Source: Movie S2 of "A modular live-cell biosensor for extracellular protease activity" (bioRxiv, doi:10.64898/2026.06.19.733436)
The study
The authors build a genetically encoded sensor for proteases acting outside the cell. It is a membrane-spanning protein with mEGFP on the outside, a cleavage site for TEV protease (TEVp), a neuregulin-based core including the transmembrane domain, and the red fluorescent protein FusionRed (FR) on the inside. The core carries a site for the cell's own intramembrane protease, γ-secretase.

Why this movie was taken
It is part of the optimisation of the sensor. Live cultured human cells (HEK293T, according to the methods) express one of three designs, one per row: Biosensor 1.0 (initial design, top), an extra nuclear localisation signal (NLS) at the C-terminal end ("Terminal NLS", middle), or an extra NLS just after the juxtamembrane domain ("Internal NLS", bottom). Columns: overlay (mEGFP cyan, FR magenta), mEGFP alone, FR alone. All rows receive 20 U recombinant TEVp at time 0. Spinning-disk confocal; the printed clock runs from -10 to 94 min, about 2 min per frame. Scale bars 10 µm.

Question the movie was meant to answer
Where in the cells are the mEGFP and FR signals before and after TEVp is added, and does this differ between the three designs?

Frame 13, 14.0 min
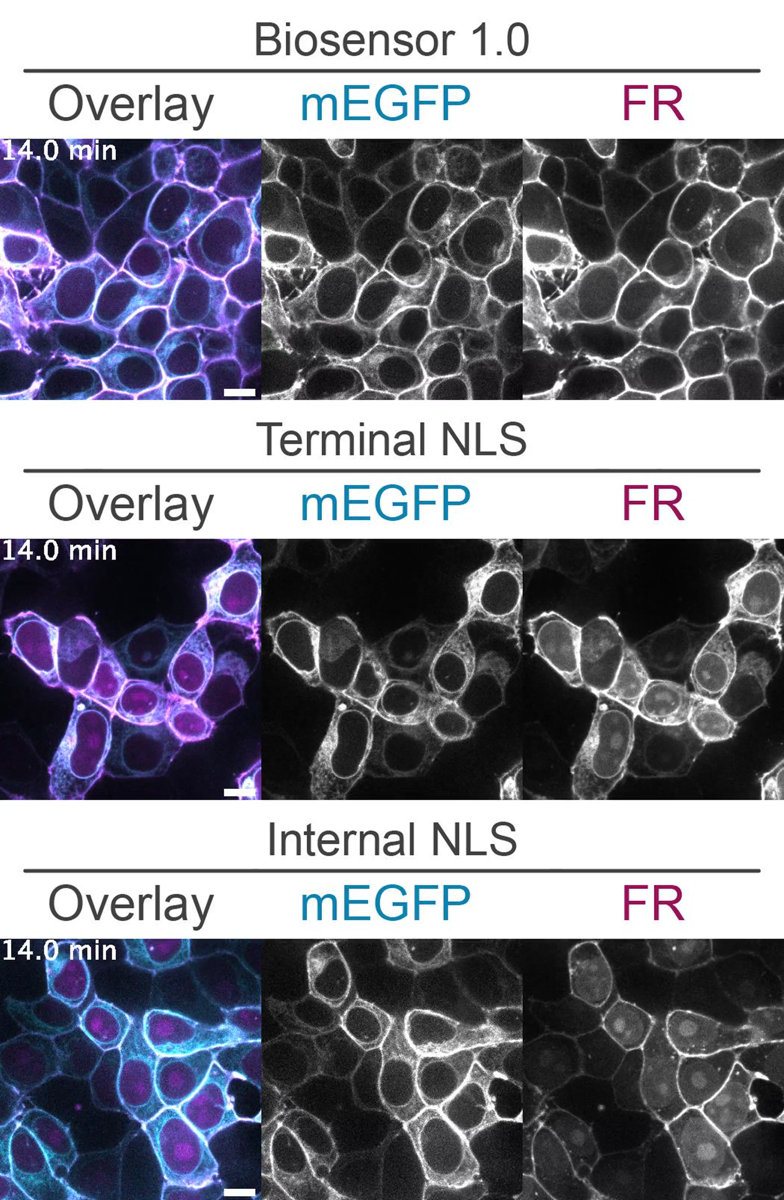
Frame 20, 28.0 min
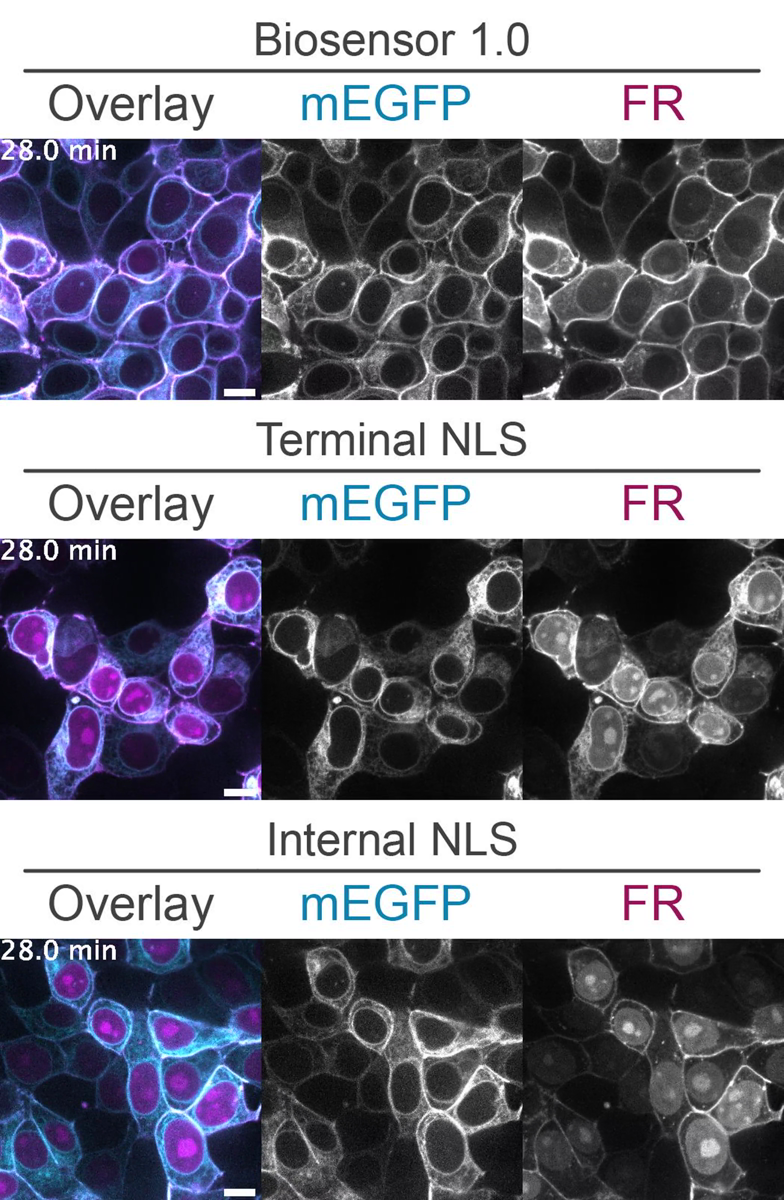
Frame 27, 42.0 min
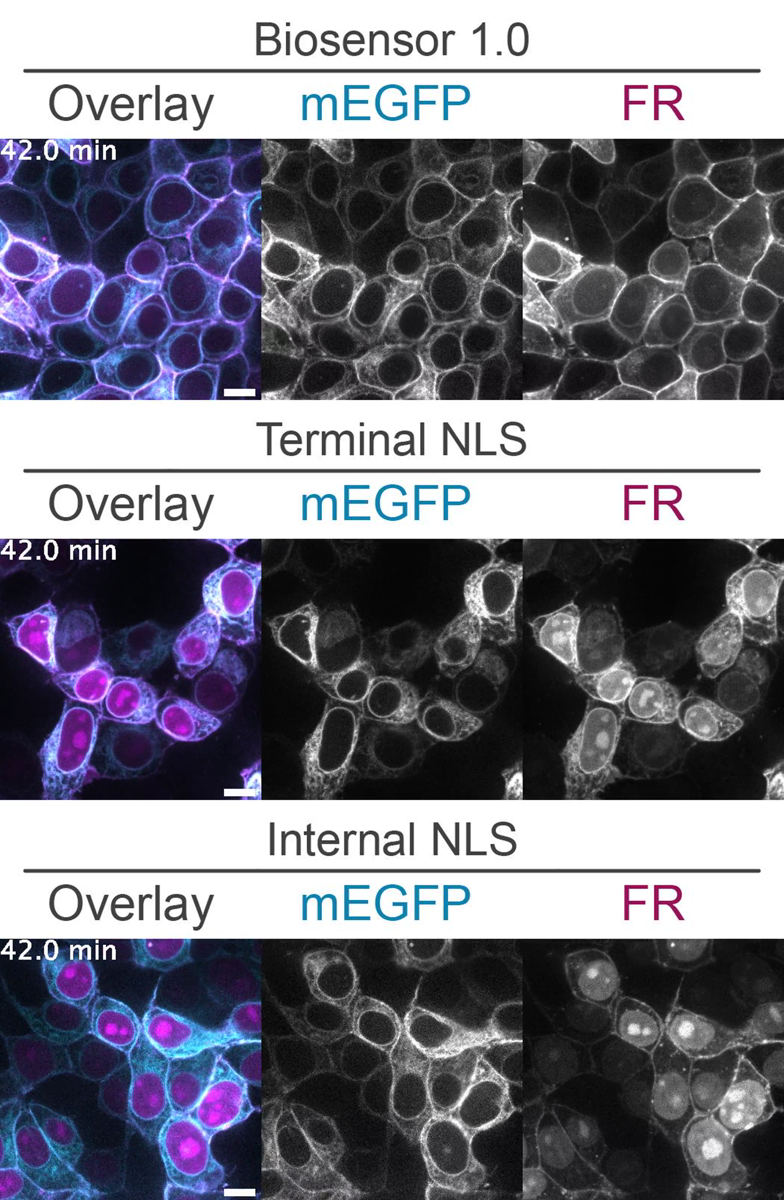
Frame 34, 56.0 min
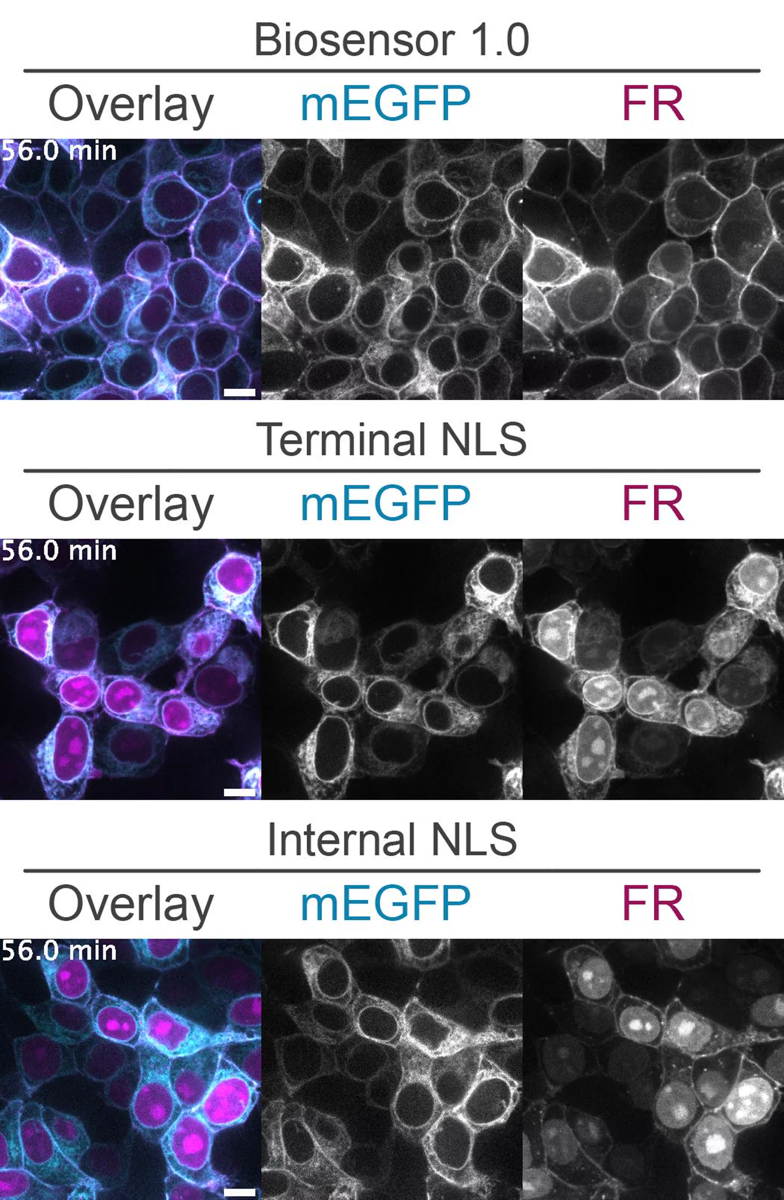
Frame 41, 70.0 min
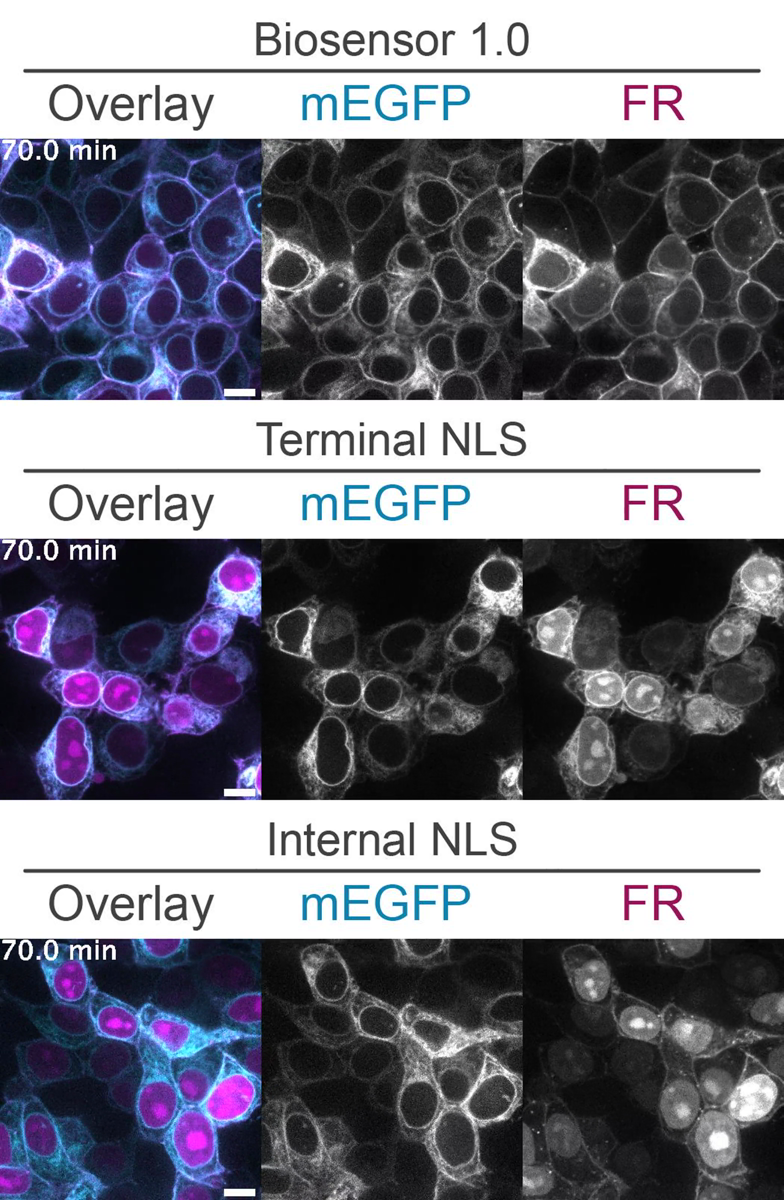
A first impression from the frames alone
Membrane FR persists longer in Biosensor 1.0, suggesting the NLS may change stub release and not only nuclear capture. Frames: Biosensor 1.0 borders shift toward FR over mEGFP after TEVp and keep roughly half their FR at 94 min. Internal NLS borders are thin in FR by about 56 min while nuclei fill. Established knowledge: intramembrane cleavage is effectively irreversible, so trapping the fragment in the nucleus should not by itself empty the membrane faster. Inference: a basic NLS, especially beside the membrane, may speed gamma-secretase cleavage or detachment from the inner leaflet. Alternatively, Biosensor 1.0 may be resupplied faster, or its freed fragment may stay bound to the membrane. My notes favoured poor retention plus degradation, which explains the missing nuclear FR but not the remaining border FR. Different expression and dim Internal NLS FR limit the comparison.

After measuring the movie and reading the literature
Extra nuclear signal: no proven faster membrane emptying
The original sensor dims more slowly at the cell edge in this one field, but its outer green half is lost more slowly too, and the authors' own replicate measurements show no extra loss of red membrane signal when a nuclear-import tag is added, so the movie does not show that the tag speeds release.

The sensor loses its outer mEGFP when TEVp cuts it; gamma-secretase then frees the inner FR. The first reader saw FR linger at the borders of Biosensor 1.0 and thin out in Internal NLS, and proposed that the NLS hastens release.

The decisive tests (stub half-life, gamma-secretase inhibition of each design, matched expression) cannot be run on this movie, which has one rendered field per design. What can be measured supports only part of the observation.

Seen: Biosensor 1.0 keeps about half its border FR (peak 0.53 at 94 min), and loses it more slowly at first. At 28 min 26 of 27 border blocks keep over half their FR contrast, against 16 of 26 in Internal NLS; half-times are 32 and 17 min. But mEGFP, which reports TEVp cutting alone, is also slower (28 versus 18 min), and the same Biosensor 1.0 in Movie S1 has an FR half-time of 22 min. Slower first-step cutting in this field is therefore the simpler reading (inference).

Late on, no difference is established: 15 of 27 versus 9 of 26 blocks at 56 min, 6 of 27 versus 10 of 26 at 94 min (p about 0.7 each). This is not proof of equality. Displaced control points give a floor of 0.15-0.23; subtracting it leaves 0.31 versus 0.26 and 0.25 versus 0.17, leaning towards the first reader, as do mean-flank contrast and a few rough hand traces at 56 min (0.58 versus 0.33), which agree at 94 min (0.30 versus 0.32).

The lingering FR does not look like cut stub. In Biosensor 1.0 FR leads mEGFP only for the first half hour (ratio up to 1.10), then drops to 0.89. Where stub persists, in CD28 or with DAPT, the ratio is 1.6-2.2.

The authors plotted this comparison. Fig. S2b gives membrane FR at 46-54 min of about 0.61, 0.69 and 0.70 for Biosensor 1.0, C-terminal and Internal NLS (N=4, 3, 4): no greater loss with an NLS. Their mask may include some freed FR, so it does not show slower loss either.

What remains is a short delay of FR behind mEGFP in Biosensor 1.0 (3.9 and 6.2 min in two fields; -0.4 in the one Internal NLS field). It would fit somewhat faster release with the NLS, and charge near the cut does matter for APP (PMC4994064), but the S2 interval includes zero. Cause and mechanism are untested; Terminal NLS could not be measured. The interpretation is not supported, and its main comparison is already in the supplement.

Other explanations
1) NLS speeds gamma-secretase cutting or detachment (about 0.12). For: FR lags mEGFP by 6.2 min [4.2-8.5] in Biosensor 1.0 in S1 and 3.9 [-3.3 to 9.9] in S2, versus -0.4 [-2.8 to 2.1] in Internal NLS and 0.8 [-0.1 to 1.7] in eNRGies; at 28 min FR minus mEGFP is -0.09 [-0.13 to -0.04] in Internal NLS and 0.02 [-0.03 to 0.05] in Biosensor 1.0; floor-corrected values. Against: mEGFP is slower as well; no late stub excess; Fig. S2b runs the other way; S1 FR minus mEGFP at 28 min is about 0; lag intervals in S2 overlap; eNRGies also differs in linker.
2) Faster resupply in Biosensor 1.0 (about 0.05). For: residual FR comes with mEGFP. Against: mEGFP recovery after washout is slow, about 252 min (eNRGies); not measured for Biosensor 1.0.
3) Freed Biosensor 1.0 fragment stays bound to the membrane (below 0.05). Against: late FR/mEGFP falls below its starting value.
4) Bleaching: PBS fields nearly flat (Fig. 1d).
5) Saturation or display scaling (about 0.08 as a main contributor): bright points were excluded and matched, but gamma and panel scales are unknown.

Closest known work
Nearest: source preprint 10.64898/2026.06.19.733436 (opened in part). Same constructs and comparison; Fig. S2b shows no greater membrane FR loss with an NLS. Left over as new: only the early kinetics and the FR-behind-mEGFP lag per design.
PMC4994064 (passages opened): removing the positive charge at residue 53, at the APP membrane junction, greatly reduces gamma-secretase cleavage. Same: basic charge near the cut. Differs: APP, loss of a junction charge; here a motif is added beyond an already basic stretch.
PMC11839477 (one passage opened): SNIPR receptors with an intracellular juxtamembrane segment; that passage does not test an NLS effect on release.
Not opened, abstracts only: PMC11502234 (type III Nrg1 cleavage and nuclear ICD), PMC7235286 (FRET sensors of gamma-secretase).
My searches found no paper testing an added NLS on stub half-life.

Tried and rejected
Mean-of-both-flanks contrast: supports the claim but is biased by nuclei. Darker-flank contrast: used, but the displaced-point control shows a floor of 0.15-0.23 late, so its late equality is not proof. Hand-traced borders: too few and several misplaced. Terminal NLS: rejected, ER and nuclear-envelope tracks. First tracking run failed on a library error. Comparing absolute colour between rows rejected: display scales apparently differ. No repeated frames: every frame differs from the one before.

